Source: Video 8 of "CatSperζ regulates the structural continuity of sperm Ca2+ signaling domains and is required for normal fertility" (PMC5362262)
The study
The authors use mice lacking the CatSperz gene to test what this subunit does in calcium signalling, flagellar beating and fertility. CatSper lets calcium into the sperm tail.

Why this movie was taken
It is part of a test of how external calcium relates to sperm motility. The sperm are from heterozygous CatSperz+/- mice, the study's controls. Epididymal sperm were incubated for 90 min in capacitating medium (HTF), tethered to a fibronectin-coated glass-bottom dish and recorded within the next 5 min at 37°C. Three panels side by side, labelled by calcium in the medium: A, 2 mM (standard); B, 0.5 mM; C, 0.1 mM. Transmitted-light grey images with no fluorescent marker; each cell has a head and a long flagellum. Stated as 1 s movies, 100 fps, played at half speed; no clock or scale bar. Caution: a field seen under C in the first frame appears under A in the last, so panel contents seem to change during the file.

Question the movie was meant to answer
Does lowering external calcium during capacitation change how the flagella of control sperm beat?

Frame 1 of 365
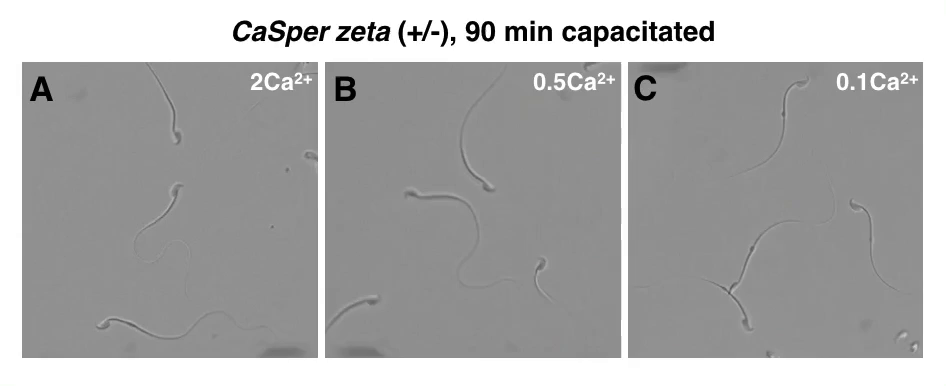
These tethered mouse sperm hold curved flagella, which fits tails caught partway through a beat, though a single frame cannot prove movement. Each cell has a hooked head, a thicker, mitochondria-wrapped midpiece and a long, thinning principal piece. Dynein motors slide the axoneme's microtubule doublets, and regulated, uneven sliding becomes travelling bends. From other work, CatSper sits in the principal piece in four rows. During capacitation, bicarbonate drives cAMP/PKA signalling, and rising internal pH helps open CatSper. The calcium that enters shifts the beat toward the deep, asymmetric bends of hyperactivation. These heterozygotes should have functional channels, so lowering external calcium tests the gradient that drives entry, along with any other effect of calcium during capacitation.

At 2 mM, two whole tails carry S-shaped waves, one strongly curved. At 0.5 mM, one flagellum bends sharply beyond its midpiece and another forms a broad arc. At 0.1 mM, the visible tails are mostly gently curved, and some carry a small swelling along the tail, probably a retained cytoplasmic droplet. These shapes could simply be different beat phases, so they do not yet reveal a calcium effect. Because panel contents seem to switch later, the calcium assignments hold only as labelled here.

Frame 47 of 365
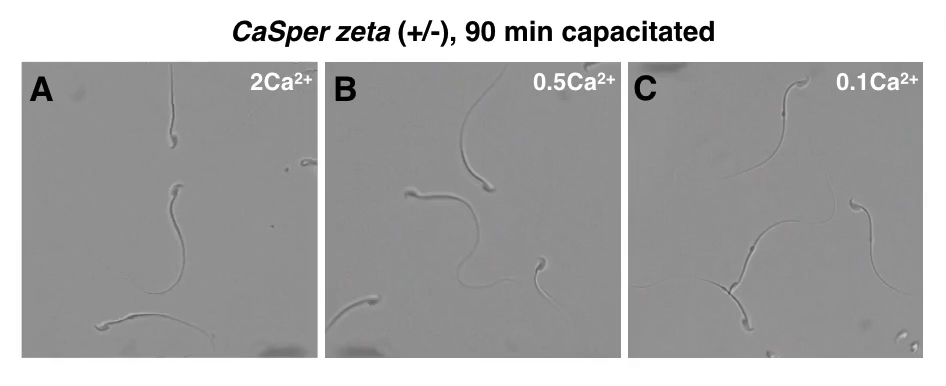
The sperm in 2 mM calcium are beating, and their dynein-driven sliding now shows as bends travelling down the tail at very different speeds. After an initial hold in every panel, these cells start moving at frame 31. The central sperm's midpiece swings into a deep bend and stays arched there for about ten frames, turning the head about its tether; that bend then reaches the principal piece as the midpiece curves back, so only about half a cycle fits here. The two neighbours are much faster: the lower midpiece repeats its bend every 4–5 frames and the upper one every 5–6, about three cycles each.

Active sliding therefore alternates between opposite sides of the axoneme in all three cells, but only the central one is slow and deep enough to suggest hyperactivation. The fast neighbours look more like the activated beat that bicarbonate and cAMP drive. Tethering itself alters the waveform.

Every sperm at 0.5 and 0.1 mM keeps the same shape. Because the 2 mM cells were equally frozen at first, those panels are probably paused, so their stillness is not evidence that low calcium stops motility.

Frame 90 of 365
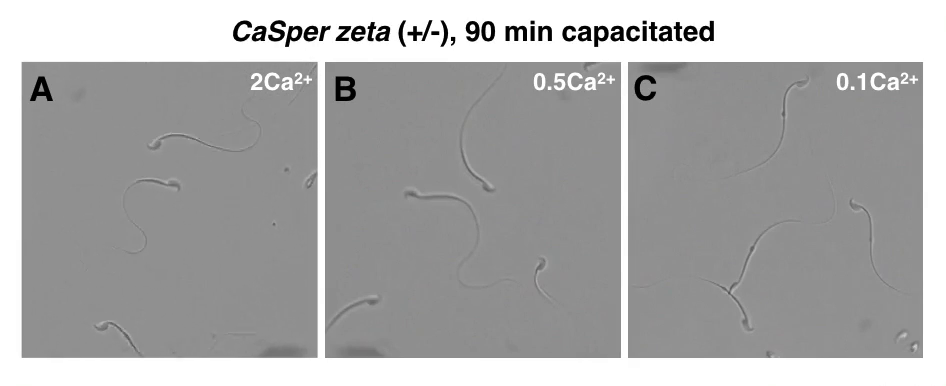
The sperm in 2 mM calcium keep beating, and they differ strongly from cell to cell. In the central cell, dynein drives a deep midpiece bend that moves into the principal piece as an opposite bend forms behind it; the midpiece then stays arched for about 14 frames before flipping back. Its cycle takes about 35 frames. The upper cell repeats its wave every 5–6 frames and the lower every 4–5, so each passes through about eight to ten cycles here. This movement ran for 60 frames from frame 31 to frame 90. If those 60 frames are the stated 1 s recording, the rates are about 1.7 beats per second for the central cell and about 11 and 14 for the others. The slow cell fits hyperactivation, reported at about 3.7 beats per second in free-swimming mouse sperm (PMC4354980); the fast cells resemble the activated beat.

The lower cell's midpiece stays curved toward one side for about three-quarters of the time, while the upper cell bends about equally both ways. The upper sperm also turns about its head by roughly a quarter turn, which a loose tether could explain.

The sperm at 0.5 and 0.1 mM remain unchanged, still most likely a paused display, so no comparison is possible yet.

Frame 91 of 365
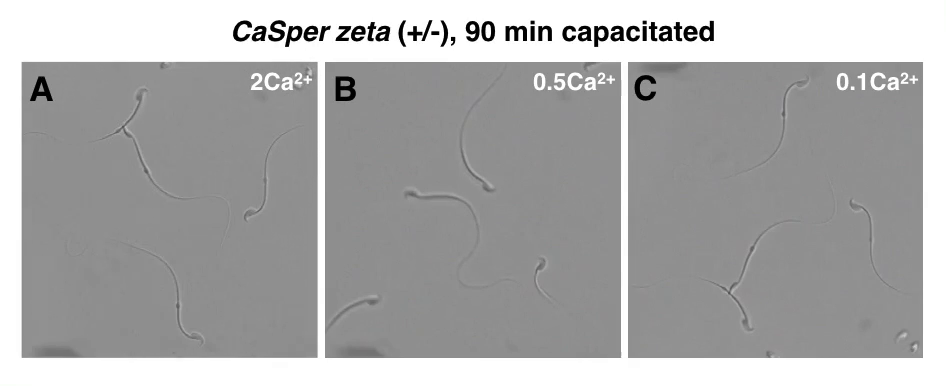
The sperm have made no visible biological response here: the three-cell field labelled 2 mM is replaced within one frame by different cells. No flagellar motion could do this, so it is a cut in the file, not a motility change. The newcomers match the sperm labelled 0.1 mM as a vertical mirror image: a pair crossing near their heads, a lone cell beside them, and a third with the same small midpiece swelling, probably a cytoplasmic droplet. Even their curvatures match, so these are almost certainly the same cells at the same beat phase.

From here, their "2 mM" label cannot be trusted; these are probably the 0.1 mM sperm. Their deep-bending predecessors cannot be said to have become straighter. Left-right turning cannot be compared between the mirrored views, although bends judged relative to each head's hook still can. The 0.5 and 0.1 mM panels remain unchanged, so a calcium effect on dynein-driven bending is still untested.

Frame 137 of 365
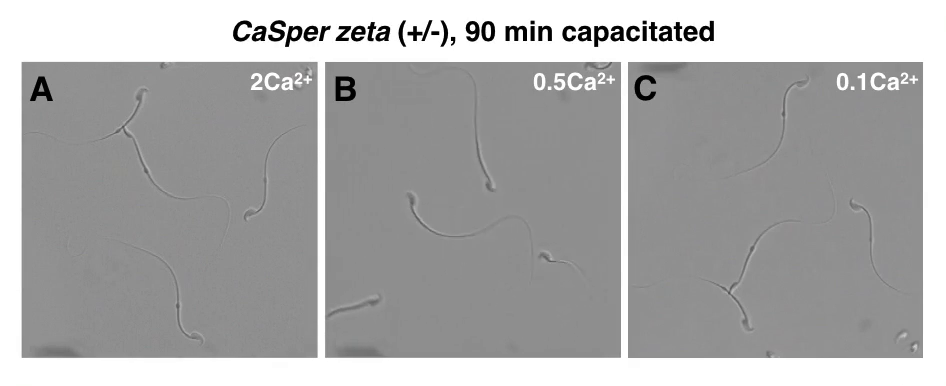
The sperm in 0.5 mM calcium now beat, so their dynein motors, ATP supply and control of sliding remain active at a quarter of the standard calcium. After a shared hold, all the clear cells start together at frame 122, which supports the earlier reading that the panels play in turn. In the central cell the midpiece swings from its held position into a deep opposite bend, returns and bends again, while the principal piece carries an opposing bend: about one and a half cycles in 16 frames, or nine to ten frames each. The upper cell keeps a similar pace, and the small lower cell turns sharply about its head.

The midpiece bends as deeply as in the 2 mM cells, so 0.5 mM supports large bends that include the midpiece. The pace lies between the slow and the fast sperm seen at 2 mM. If 60 frames span 1 s, it is about 6–7 beats per second, closer to an activated beat than to the slow hyperactivated one. Whether CatSper entry contributes is not shown. Both fields of probable 0.1 mM sperm remain held, so the lowest calcium is still untested.

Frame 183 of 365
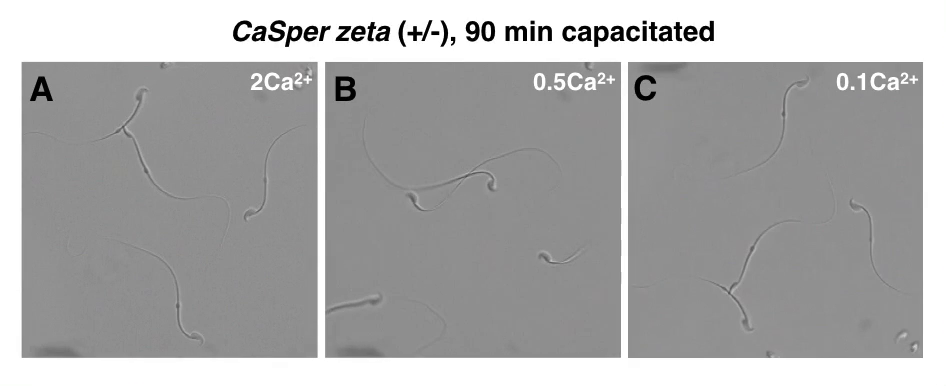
The sperm in 0.5 mM calcium keep beating steadily until the panel stops at frame 181. The central cell repeats its wave every nine to ten frames, nearly five more cycles: its midpiece bends to one side, the bend travels down the principal piece, and an opposite bend replaces it within about five frames. The upper cell takes about nine frames per cycle, the out-of-focus cell at the lower edge about eight. If 60 frames span 1 s, these are about 6–7.5 beats per second, faster than the slow 2 mM cell but slower than its two neighbours.

The upper cell's midpiece swings one way in about six frames and back in three or four, cycle after cycle. Opposing dynein groups may therefore act for unequal times, although its bends reach similar depths on both sides. It also swings at least a sixth of a turn around its head until its tail crosses the central one; a loose tether or contact could contribute.

Cytosolic calcium is normally around 0.1 µM, so 0.5 mM still leaves a steep inward gradient. CatSper entry could continue, but this pace alone does not show hyperactivation. The probable 0.1 mM sperm remain held and untested.

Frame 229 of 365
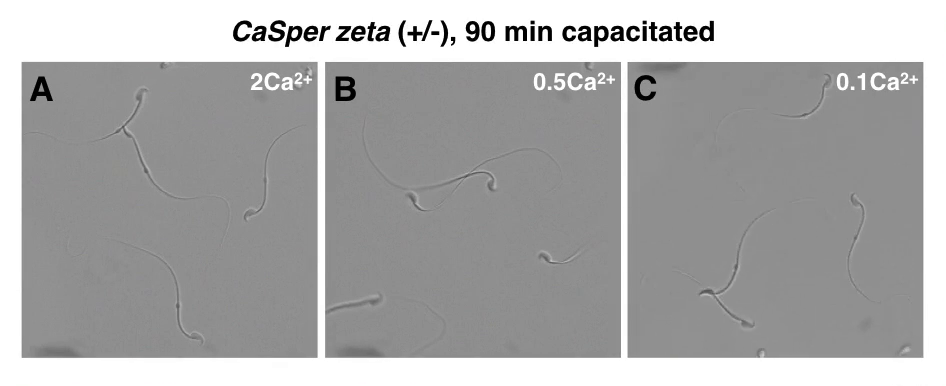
The sperm labelled 0.1 mM calcium now beat, so a 90 min incubation at one-twentieth of the standard calcium has not stopped dynein-driven sliding. Their earlier stillness was a pause, as suspected: they hold at first, then all four clear cells change shape together from frame 212 while the other two panels are held.

The lone cell beside the pair bends its midpiece to one side, reverses, and returns in about nine frames, so about two cycles pass here. Each cell of the crossing pair takes about eight frames, its midpiece bending to one side and then the other. The upper cell throws its tail into a deep U-bend. All four carry a small swelling at the end of the midpiece, probably a retained cytoplasmic droplet, and still bend strongly on both sides of it. The pair's upper cell also slides forward, drawing its head across and away from its partner's midpiece.

If 60 frames span 1 s, these are about 6.5–8 beats per second, close to the pace at 0.5 mM. At 0.1 mM the inward calcium gradient remains steep, so some CatSper entry or stored calcium may support this, but basal beating may need little calcium influx.

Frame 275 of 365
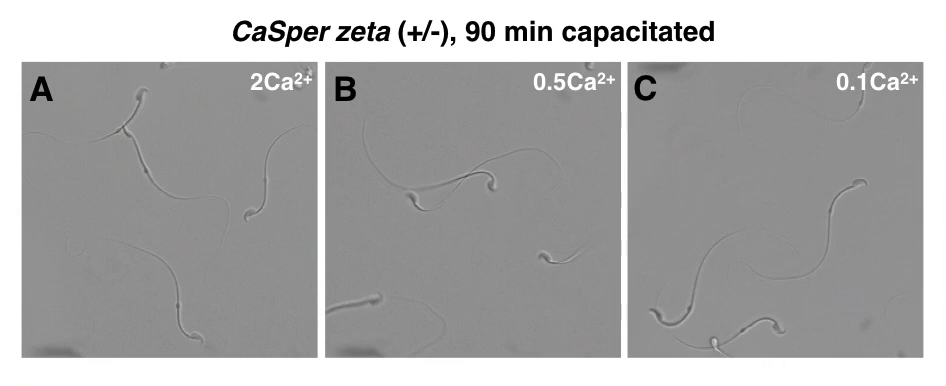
The sperm labelled 0.1 mM calcium sustain regular, deep beating until the panel stops at frame 271. The lone cell repeats its wave about every nine frames, and the two paired cells about every eight, so roughly five cycles pass here; the upper cell is a little slower. Each midpiece reverses fully within four or five frames and the bend then travels into the principal piece. If 60 frames span 1 s, these are about 5.5–8 beats per second. That overlaps the 0.5 mM cells, but lies below the two fast cells and well above the slow cell at 2 mM.

The lone cell and both paired cells bend about equally to either side, so their midpieces show no clear asymmetry. The pair's upper cell also advances by more than the length of its midpiece and uncrosses from its partner, so it is sliding on the glass, not firmly tethered.

A twentyfold calcium reduction lowers calcium's equilibrium potential by only about 40 mV, leaving strong inward drive, so residual CatSper entry may continue. A near-symmetric, regular beat does not require it, however: removing external calcium, or blocking CatSper, makes hyperactivated mouse sperm beat symmetrically again (PMC2729922). The other panels remain held.

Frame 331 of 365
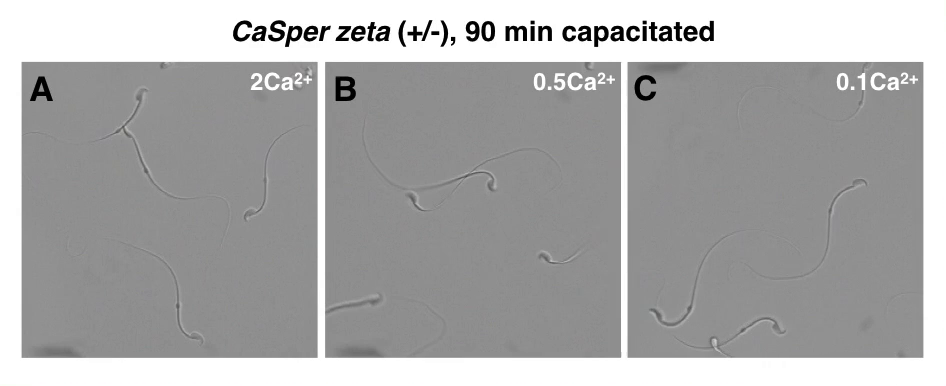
The sperm show no new biological response here: every flagellum in all three panels keeps its curvature, including the 0.1 mM cells that were beating until frame 271. This is most likely a display hold, not dynein arrest from low calcium. The hold outlasts several of their 8–11-frame cycles, yet all the 0.1 mM cells are held at different beat phases, with even the thin, free ends of their tails fixed. Independent cells losing ATP or calcium would be expected to slow and fail at different times.

The evidence therefore stays at one 60-frame stretch per calcium level. Large bends involving the midpiece persist from 2 to 0.1 mM. The 2 mM cells split into two fast beaters and one very slow, deep one, whereas the cells at 0.5 and 0.1 mM share a similar intermediate pace. CatSper may still pass calcium down a steep gradient, but so few tethered cells cannot tell whether lower calcium narrowed this range or the fields simply contained different cells.

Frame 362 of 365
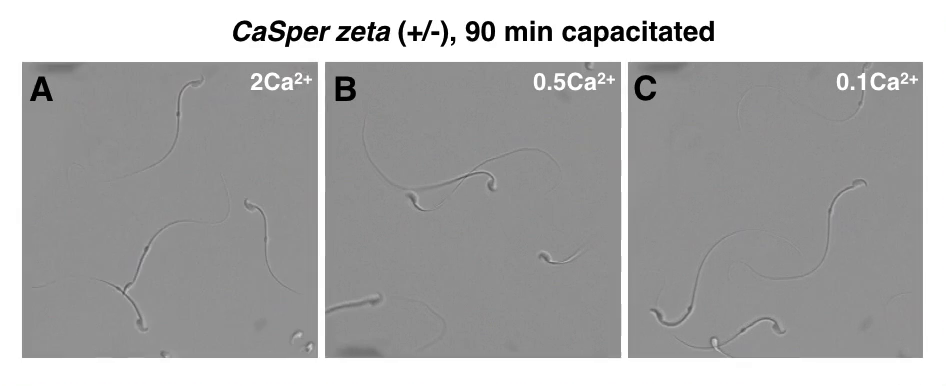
The sperm in all three panels show no new flagellar activity. The field labelled 2 mM simply turns over top to bottom, with every head, droplet and tail bend in the same mirrored place. Dynein-driven bending cannot invert a whole field of separately tethered cells while keeping each beat phase, so this is an edit in the file. The flip restores the orientation in which these sperm first appeared under 0.1 mM, strengthening the earlier reading that they are the low-calcium cells, not 2 mM sperm that lost their deep bends. Mirroring also reverses the apparent side of a bend, so asymmetry should be judged against each head's hook.

The movie therefore ends with one 60-frame stretch of beating per calcium level. Control sperm at 0.1 mM still bend deeply and regularly, every 8–11 frames, much like those at 0.5 mM. CatSper entry down a still steep gradient may support this, but calcium is not measured here, and separating a calcium effect from the wide spread among the 2 mM cells would need many more sperm.

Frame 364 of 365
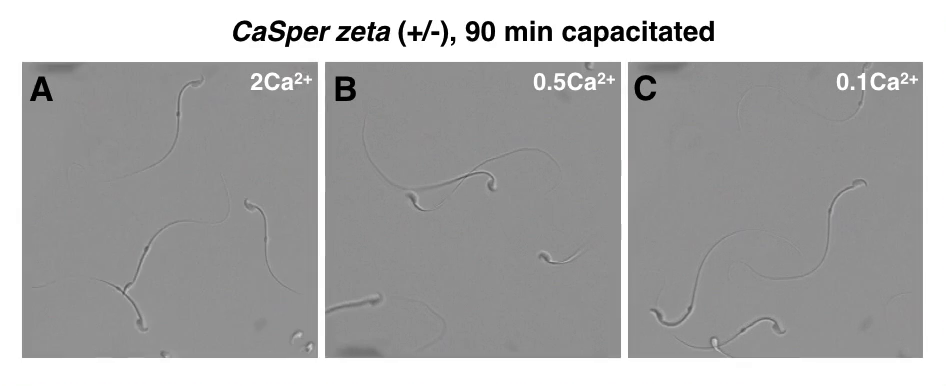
The sperm show no change over these last two frames: every midpiece bend and even the thin, free tail tips keep their position in all three panels. Two frames are a fifth to a quarter of the 8–11-frame cycle at 0.1 mM, enough to shift a beating tail visibly. Because the stillness continues the shared hold seen earlier, it most likely reflects the paused display and not dynein arrest or calcium loss.

The answer therefore rests on the earlier moving stretches. Control sperm at 2, 0.5 and 0.1 mM calcium all formed deep bends reaching the midpiece, so lower calcium did not stop beating. The slow, long-held bends appeared only in one 2 mM cell, and the fastest beats only in its two neighbours; sperm at both lower levels beat at an intermediate pace. Whether calcium entry through CatSper explains that difference cannot be judged from three to five cells per field, and these frames do not measure calcium.

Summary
Mouse sperm swim because dynein slides the axoneme's microtubule doublets, making bends that travel down the tail. From other work, CatSper admits calcium in the principal piece, promoting the deep, asymmetric bends of hyperactivation. The panels play in turn, 60 frames each, so the stillness between stretches is a display hold and not dynein arrest. At 2 mM calcium (frames 31–90) one sperm made slow, deep, long-held bends, about 35 frames per cycle, while its two neighbours cycled every 4–6 frames. At 0.5 mM (122–181) the clear cells cycled about every 8–10 frames. At 0.1 mM (212–271) four cells cycled every 8–11 frames. If 60 frames are the stated 1 s, these are about 1.7, 11 and 14 beats per second at 2 mM, 6–7.5 at 0.5 mM and 5.5–8 at 0.1 mM. Midpiece bends were similarly deep at all three levels. From frame 91 the field labelled 2 mM shows the starting image of the 0.1 mM cells, mirrored until frame 362.

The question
The movie answers partly. Lowering calcium twentyfold did not stop control sperm beating or flatten their midpiece bends. The beat rates did differ between fields: the two fastest beaters and the only slow, hyperactivated-looking one were at 2 mM, while sperm at 0.5 and 0.1 mM kept an intermediate, regular pace. Another recording of capacitated sperm of this genotype at 2 mM in this study also shows fast cells, about 4–6 frames per cycle. Lower calcium may therefore slow the fast beat, limit hyperactivation, or both. Bicarbonate's speeding of the beat needs external calcium but not CatSper, whereas hyperactivated asymmetry needs calcium entry through CatSper (PMC2729922). These would be separate routes, and the movie cannot tell them apart. With three to five tethered cells per level, cell-to-cell variation could explain the difference. No zero-calcium, uncapacitated or CatSperz-null cells are shown here. Frames after 271 add no motility evidence.

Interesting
1. Sperm in one 2 mM field differ about eightfold in beat rate (frames 31–90). They may sit at different stages of capacitation, with only the slow, deep one hyperactivated. The rate difference is certain, the cause a guess. Imaging calcium together with the beat in single cells, before and after a CatSper blocker, would test it.

2. The upper cell at 0.5 mM swings its midpiece one way in about six frames and back in three or four, over six cycles (122–181). Opposing dynein groups may be active for unequal times. Confidence in the timing is moderate, since it comes from one cell whose head also turns. Curvature could be traced relative to the head's hook in many cells at each calcium level.

3. All four clear sperm at 0.1 mM carry a swelling at the end of the midpiece, probably a retained cytoplasmic droplet, yet bend deeply, and one slides forward by more than a midpiece length. Droplet retention may not prevent strong bending. Droplet identity is fairly likely; any link to low calcium or weak adhesion is only a guess, since a 2 mM cell also shifts its head. Beats of droplet-bearing and droplet-free cells from the same male could be compared.

